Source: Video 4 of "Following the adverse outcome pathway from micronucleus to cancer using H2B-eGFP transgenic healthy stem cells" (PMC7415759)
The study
The authors made a self-renewing, non-tumour cell line from koi carp brain (KCB, Cyprinus carpio) that constantly expresses histone H2B fused to eGFP. They use live imaging of the nuclei to test chemicals for genetic damage, such as micronuclei.

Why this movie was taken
It belongs to the basic description of how the line proliferates. H2B-eGFP (green) marks chromatin, so nuclei and dividing chromosomes are visible; it is overlaid on a grey transmitted-light image of the cells. Single panel, adherent cells, cultured at 26 °C in the study. Blue arrows are labelled "Asynchronous" and pink arrows "Synchronous"; the paper uses these words for the timing of interphase and division. Scale bar 200 µm. No clock is printed and the frame interval is not given; many frames are repeats. Treatment is not stated for this movie (probably untreated).

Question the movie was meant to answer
When do individual cells and their daughters divide, how do they look as they do so, and how does timing compare between cells?

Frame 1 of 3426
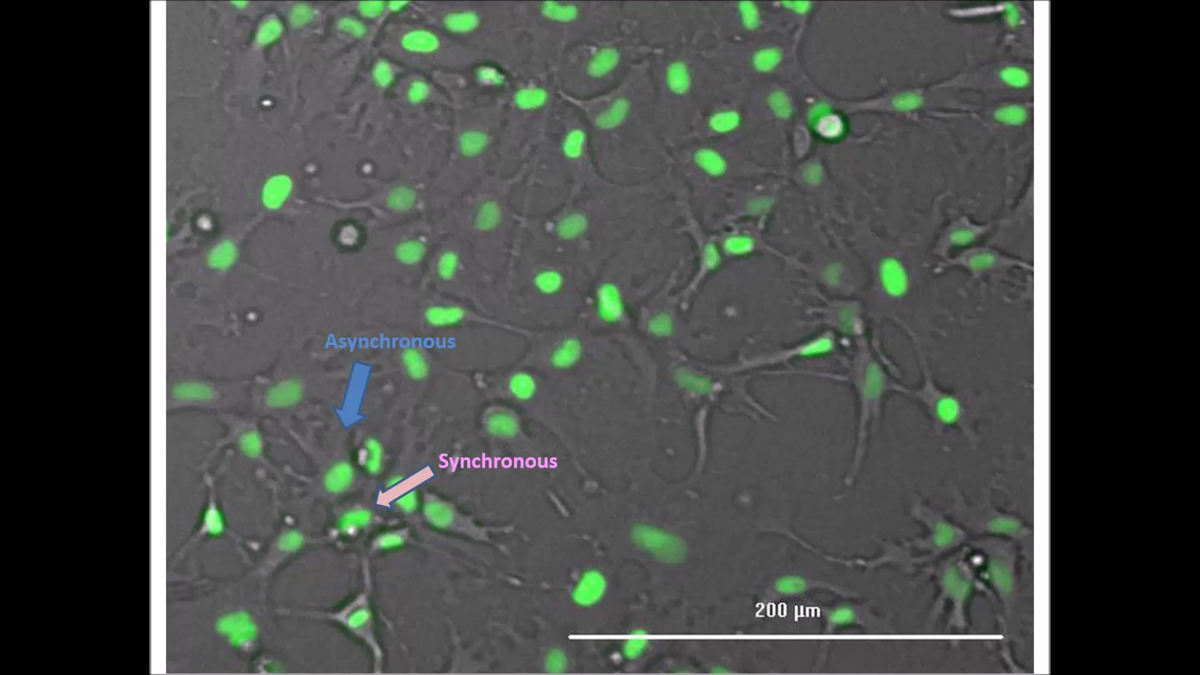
These koi carp brain cells are growing as a sparse, attached sheet, and nearly all appear to be in interphase, with smooth oval nuclei roughly 10–17 µm long. One exception lies just below the pink-marked cell: a contracted, star-shaped cell holds a small, dense chromatin mass and is probably in mitosis. The other cell bodies are flat, and many extend thin, branched processes across open substrate toward neighbours, so there is still room to spread and divide.

H2B-eGFP is built into nucleosomes, so it follows the DNA through the cycle. In dividing cells generally, the diffuse nuclear signal condenses into chromosomes, aligns as a plate and splits into two sets, while the cell rounds up and later respreads. Nuclei here differ severalfold in brightness, probably through unequal transgene expression, DNA content, compaction or nuclear flattening, so brightness alone cannot stage a cell.

A few nuclei depart from the smooth oval: one near the lower edge is lobed, and a crescent-shaped one by the marked group abuts a refractile body. Neither shape proves mitosis or damage. Refractile spheres without H2B signal are probably dead cells or debris.

The test is whether the marked cells and their daughters enter division together or apart. A single time point cannot show that, since neighbours in interphase may be at different stages of G1, S or G2.

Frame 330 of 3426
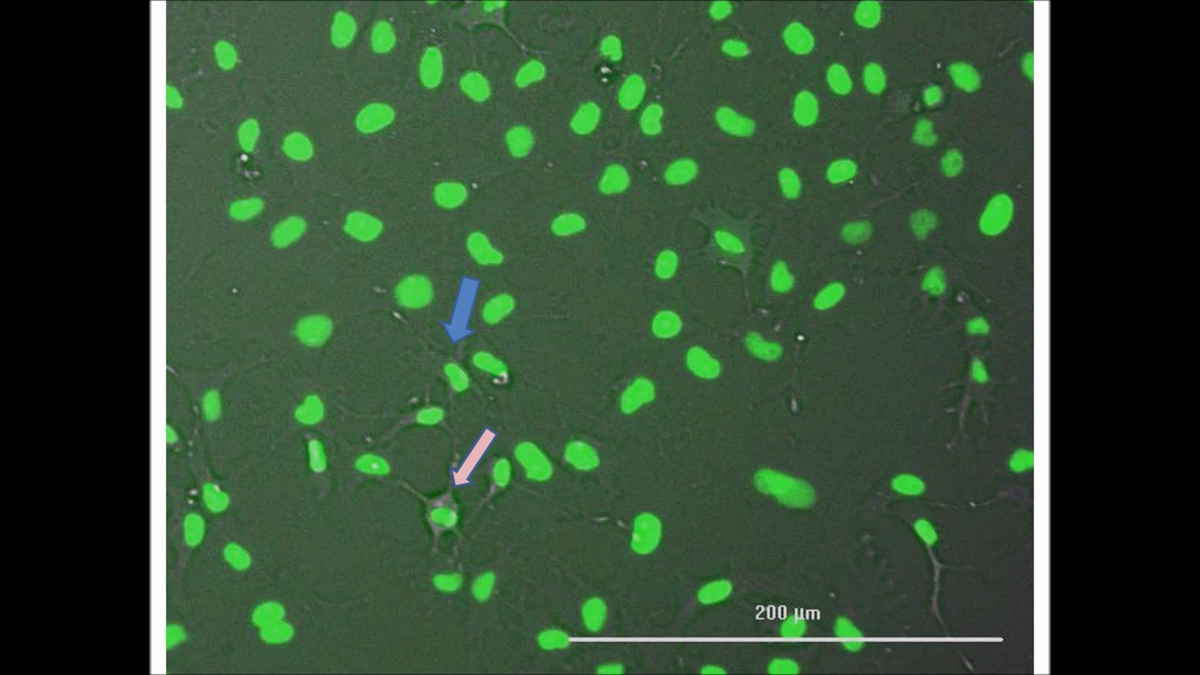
The blue-marked cell has divided while the pink-marked cell is still in mitosis, so these neighbours are out of phase. The blue-marked cell's chromatin became ragged, then gathered into a compact bar as the body drew in, then split into two parallel sets in anaphase; its daughters moved apart and are now smooth ovals in separate cell bodies. The cell kept long processes instead of rounding up fully, perhaps holding anchorage while the spindle worked.

The pink-marked cell is following the same course. Its smooth nucleus broke into a ring-like prometaphase mass and has narrowed to a short bar in a contracted, star-shaped body, probably a metaphase plate. A distant cell, right of centre, also formed a ragged ring and then a slanted plate, with a few pieces of chromatin still off it for a time. The star-shaped cell just below the pink-marked one divided first of all, near the start of the recording.

The lobed and crescent-shaped nuclei persist, which argues against either being in mitosis. The field-wide H2B-eGFP brightening includes the background, so it reflects imaging, not expression.

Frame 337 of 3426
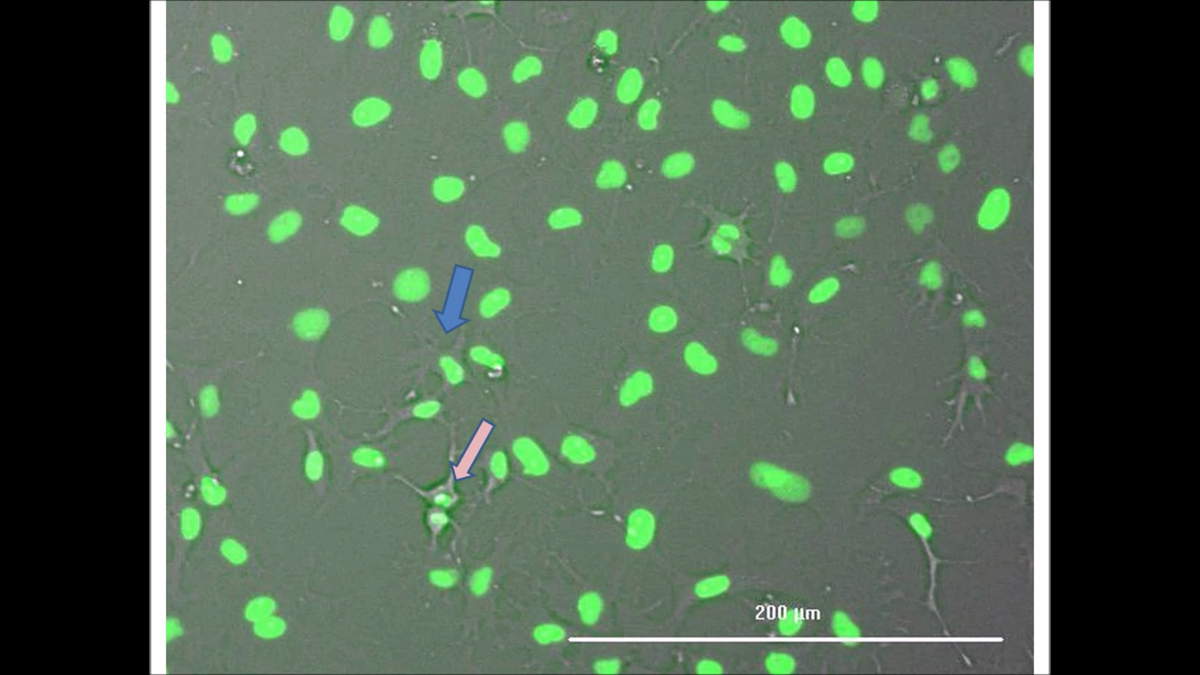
The pink-marked cell has now divided, after its blue-marked neighbour, which confirms that its short chromatin bar was a metaphase plate and that the contracted, star-shaped body belongs to mitosis itself. Its single H2B-eGFP mass has become two small, compact ones about 10 µm apart on either side of where the plate sat. The bright, rounded bodies around them suggest telophase or cytokinesis, with chromatin still condensed, though a finished cut between the daughters is not clear. Thin processes still anchor the pair.

The distant unmarked cell, right of centre, has drawn in its spread margin to a spiky outline, and its slanted plate has split into two adjacent masses. It is in anaphase or early telophase, so it is nearly in step with the pink-marked cell despite the distance, perhaps by chance.

The blue-marked cell's daughters remain smooth interphase ovals, and most other nuclei are unchanged.

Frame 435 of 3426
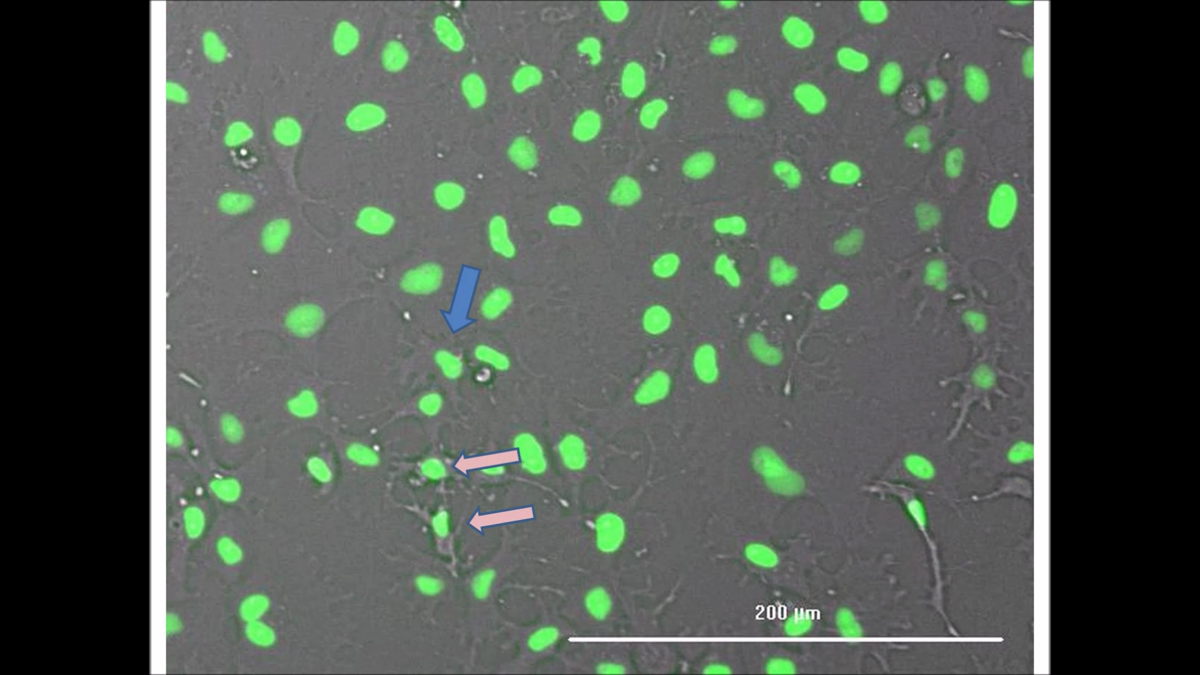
The pink-marked cell's two daughters have left mitosis and are re-establishing themselves as separate interphase cells. Their nuclei moved from about 10 to about 26 µm apart; most of the gap, to about 21 µm, opened over a few consecutive images soon after the split, followed by slow drift. That early phase probably reflects the daughters pulling away from each other on their substrate as cytokinesis finished. A thin strand lay between them as they parted, perhaps an intercellular bridge or a retraction fibre, and no H2B-eGFP is visible along it, so there is no sign of lagging chromatin at this resolution. Their nuclei are now larger and smoother, consistent with chromatin decondensing, and their once bright, rounded bodies are flattening and sending out processes.

The distant unmarked cell did complete division: its two masses are now separate nuclei about 20 µm apart, still small and irregular, as expected early in G1.

The blue-marked cell's daughters remain in interphase. Both sister pairs still look matched in stage, but whether sisters stay in step awaits their next mitoses.

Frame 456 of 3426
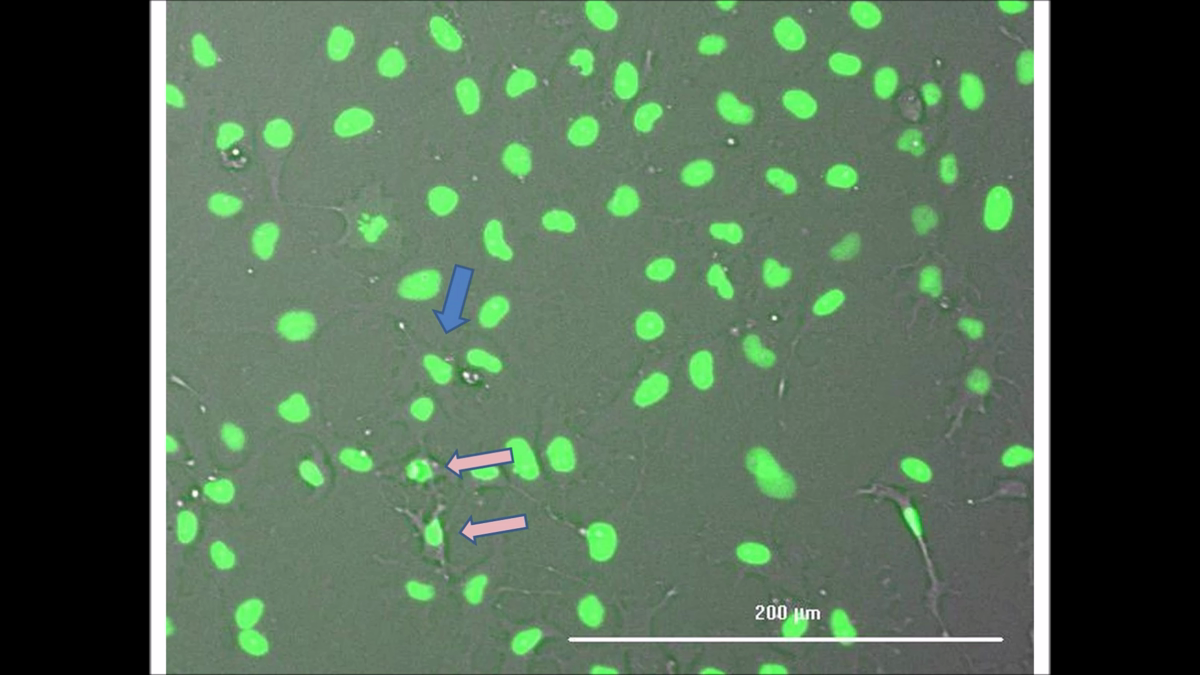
An unmarked cell above and to the left of the blue-marked daughters has entered mitosis, independently of the pink-marked pair, which is already in early G1. Its nucleus was a smooth oval; in one abrupt step the H2B-eGFP became a ragged cluster of dense clumps with projecting pieces and no clear nuclear edge. This best fits prometaphase: chromosomes have condensed and the envelope has probably broken down, but no aligned plate has formed. Nuclear fragmentation in a dying cell is the alternative, though the body is intact, without obvious blebbing. The body now stands out as a broad polygon with a long process, so it is probably thickening while still attached. It is less drawn in than the star-shaped cells seen earlier, so contraction may vary or come later.

The pink-marked daughters have drifted slightly further apart, to nearly 30 µm, and remain in interphase, as do the blue-marked cell's daughters. The upper pink-marked nucleus looks uneven, perhaps because bright material overlies it.

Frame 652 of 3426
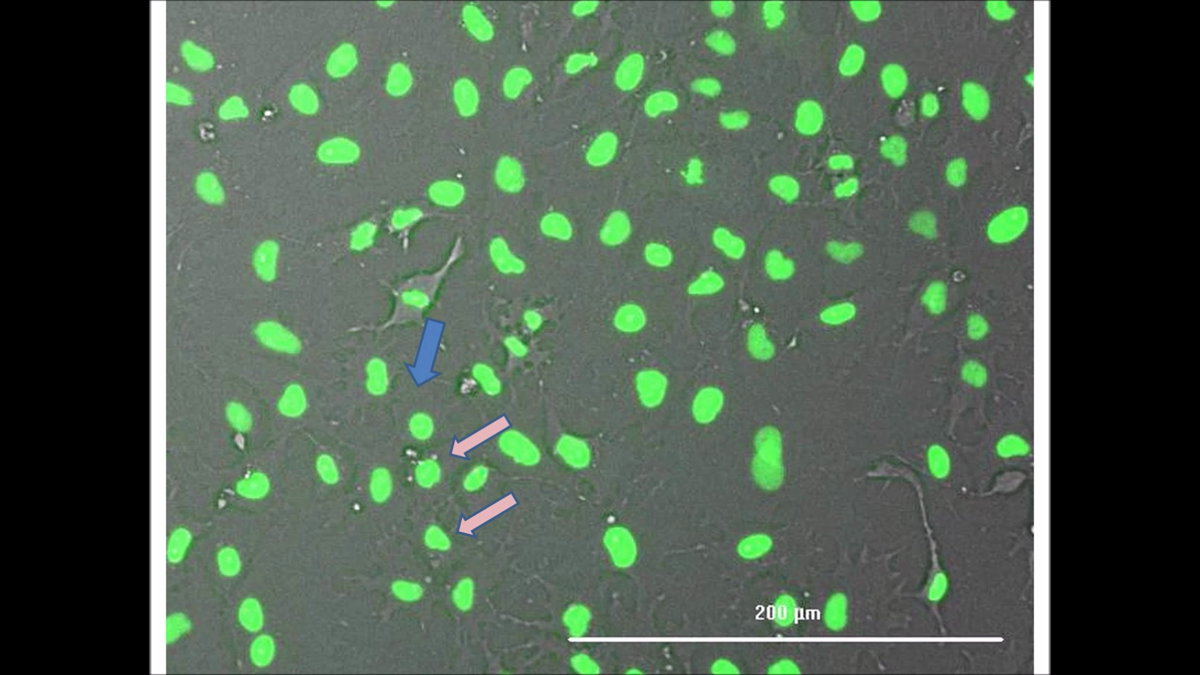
Mitosis is now under way across the sheet, but neighbours run through it on separate schedules. The ragged cell from the last note was in prometaphase, not dying: its chromatin split, and the daughters now lie about 20 µm apart. Three more unmarked cells have also divided, one beside the blue-marked daughters and two in the upper right half.

The cell just above the blue-marked daughters shows the order best. Its large, smooth nucleus stayed unchanged, then became a ring of chromatin, a typical prometaphase arrangement around a forming spindle. It is now a compact bar, probably a metaphase plate, in a sharply contracted body. Contraction here completes after condensation, as it did in the marked mothers. Two further cells, near the top edge and upper centre, have ragged, condensed chromatin and are probably in prometaphase or metaphase.

Both marked sister pairs remain in interphase; the blue-marked sisters have migrated to about 30 µm apart.

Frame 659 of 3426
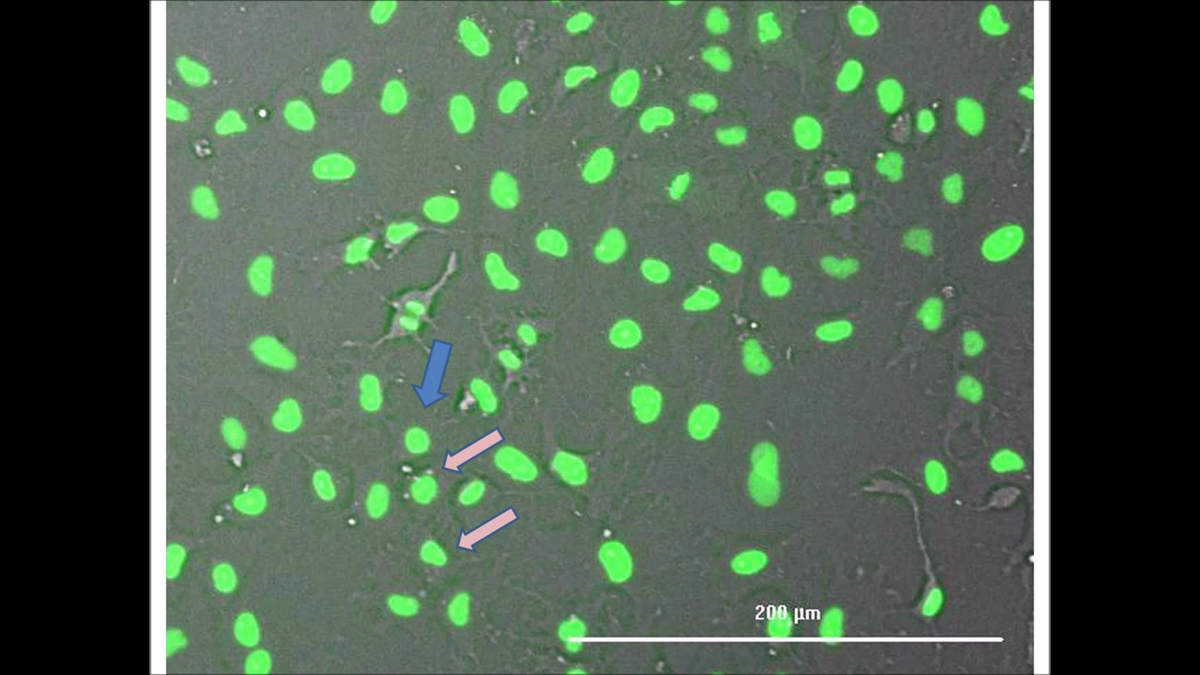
The contracted cell just above the blue-marked daughters has entered anaphase, which confirms that its compact bar was a metaphase plate. In one recorded step the H2B-eGFP bar became two parallel bars about 7 µm apart, separated across the plate's width. In animal cells generally, this split follows once the chromosomes are properly attached to the spindle and separase cuts the cohesin joining sister chromatids. The two sets look similar in size, with no chromatin visibly lagging between them at this resolution. They still share one cell body with no clear furrow, so cytokinesis has yet to finish, and the long processes still anchor it.

The upper-centre cell is one stage behind: its ragged chromatin has narrowed into a slanted bar, as chromosomes congress toward a metaphase plate. A small projection suggests that alignment may be incomplete. The cell near the top edge remains ragged and condensed, probably still in prometaphase.

Both marked sister pairs remain in interphase.

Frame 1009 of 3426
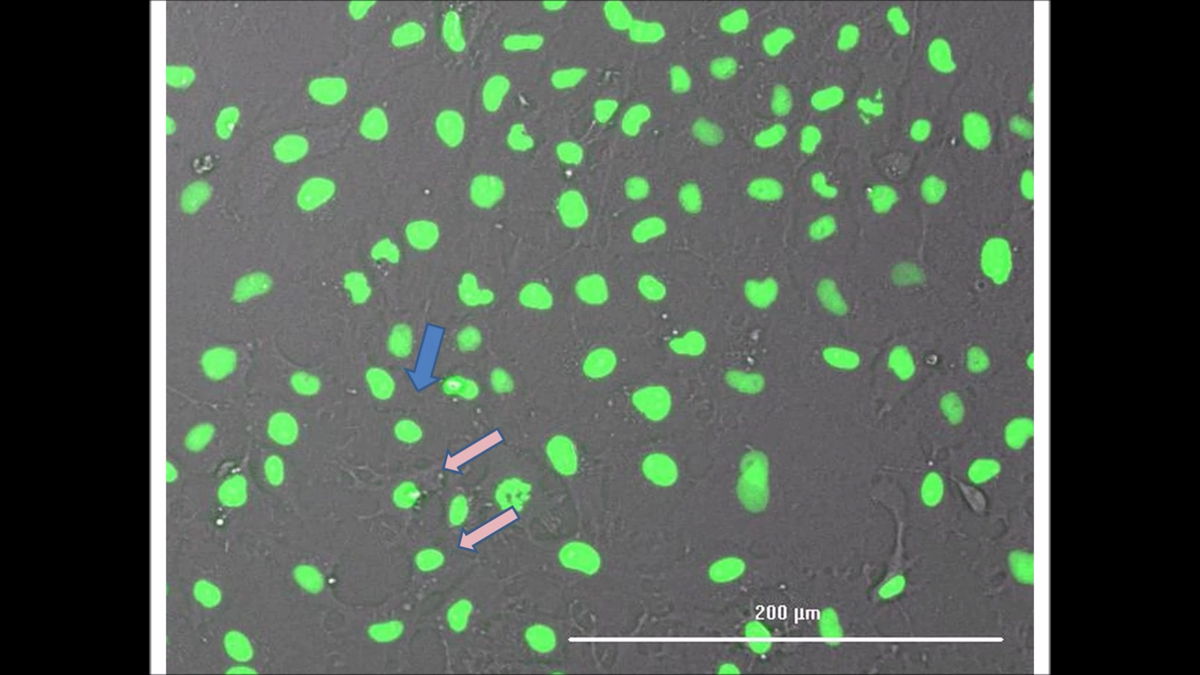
Division continues as a staggered relay: cells in mitosis at the last note have finished, and others have taken their place. The anaphase cell above the blue-marked daughters split into two cells. The daughter nucleus I can follow became larger and dimmer than its neighbours as its body respread, consistent with decondensing, flattening chromatin and half the mother's DNA. The upper-centre cell has also produced two nuclei, so its slanted bar was a metaphase plate.

Just right of the pink-marked sisters, a large nucleus that stayed smooth for most of the interval has abruptly become a ragged, clumped ring with projecting pieces, most likely prometaphase. An upper-right cell shows similarly broken-up chromatin, though nuclear fragmentation remains possible there.

No marked daughter shows mitotic chromatin, so both pairs still appear to be in interphase. The upper pink-marked nucleus remains uneven beside refractile material. The crescent nucleus curves around its refractile body, which now overlaps it, suggesting mechanical indentation.

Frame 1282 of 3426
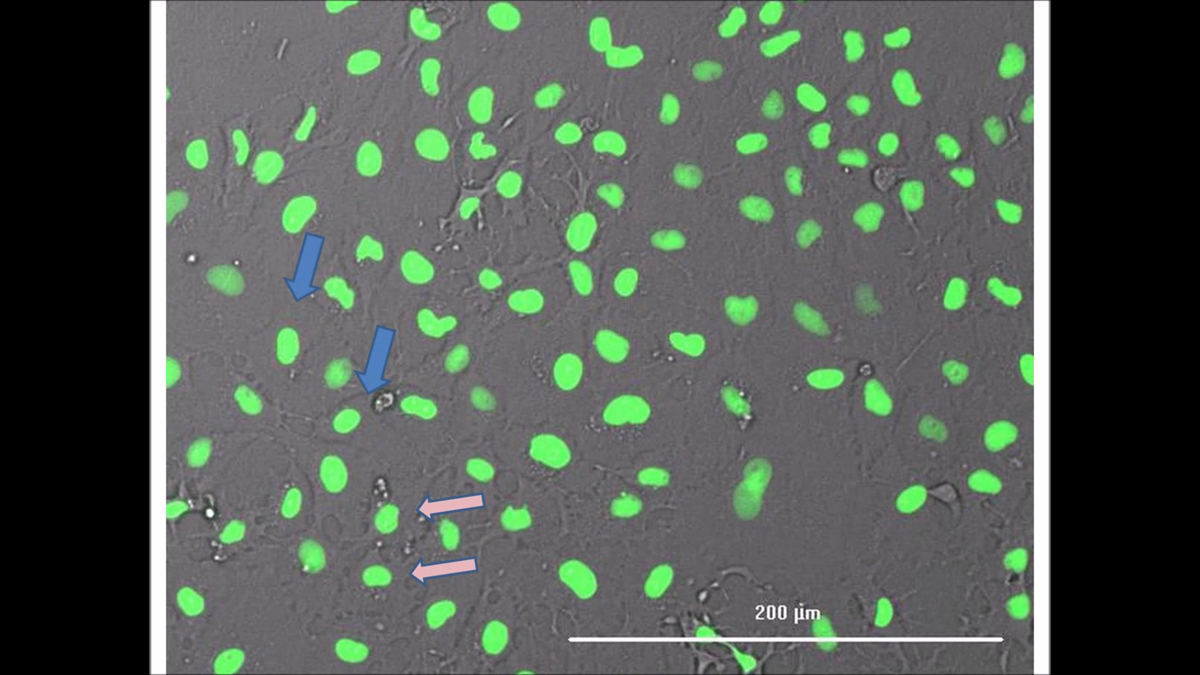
The sheet goes on dividing cell by cell, but one division leaves chromatin behind. About 100 µm to the right of the pink-marked sisters, an anchored, star-shaped cell formed a metaphase plate and then entered anaphase with a small piece of H2B-eGFP stranded between its two sets. Small H2B-eGFP dots then stayed beside both daughter nuclei, so lagging chromatin has probably formed micronuclei. In HeLa cells under replication stress, lagging chromatids and chromatin bridges do give rise to micronuclei (PMC2851613). Near the lower edge, a thin H2B-eGFP thread stretches between two newly separated nuclei, probably a chromatin bridge.

Other cells divided cleanly: the prometaphase cell beside the pink-marked sisters, the broken-up cell at upper right, which was therefore in mitosis rather than fragmenting, and two cells above the blue-marked group. One such daughter is still narrow and spiky while its sister is rounder, so respreading need not be simultaneous.

Both marked sister pairs remain in interphase. Separate arrows now follow the blue-marked sisters, which have migrated from about 26 to 43 µm apart; the pink-marked pair stays within about 30 µm. The upper pink-marked nucleus now looks smooth, so overlying refractile material probably caused its unevenness.

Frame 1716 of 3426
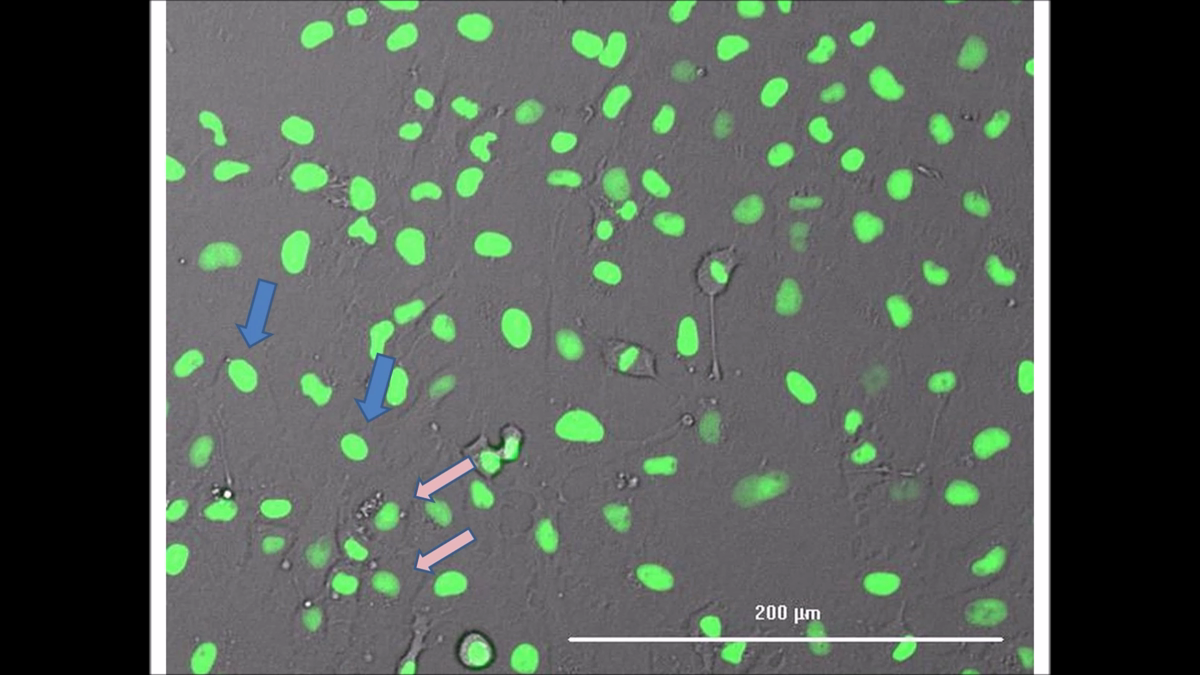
The sheet is passing another staggered wave of mitoses, while all four marked daughters stay in smooth-nucleus interphase. The pink-marked sisters remain about 30 µm apart, but the blue-marked pair has migrated from about 43 to 60 µm, so separation continues without affecting their apparent stage.

Two neighbours just left of the lower pink-marked daughter showed condensed, mitotic chromatin together and have since divided. They were in step at mitosis, perhaps because they shared a recent mother, or by chance. Right of the pink-marked pair, a cell with a large nucleus contracted and is now in telophase. Two cells nearer the centre have bar-like chromatin, probably metaphase plates; one trails a long process. An upper-centre cell has divided with small H2B-eGFP fragments beside one daughter, suggesting missegregated or broken chromatin.

One cell near the pink-marked pair has probably died. Its large, smooth nucleus sat in a body that suddenly pulled in and blebbed; H2B-eGFP became speckled through a refractile sphere, which then vanished. No plate or daughter pair appeared, so this looks like apoptosis and detachment rather than mitotic rounding. A different sphere, near the lower edge, keeps one compact chromatin mass and is probably mitotic.

The lower-edge H2B-eGFP thread persisted for a while, then parted into two nuclei, one left tapered.

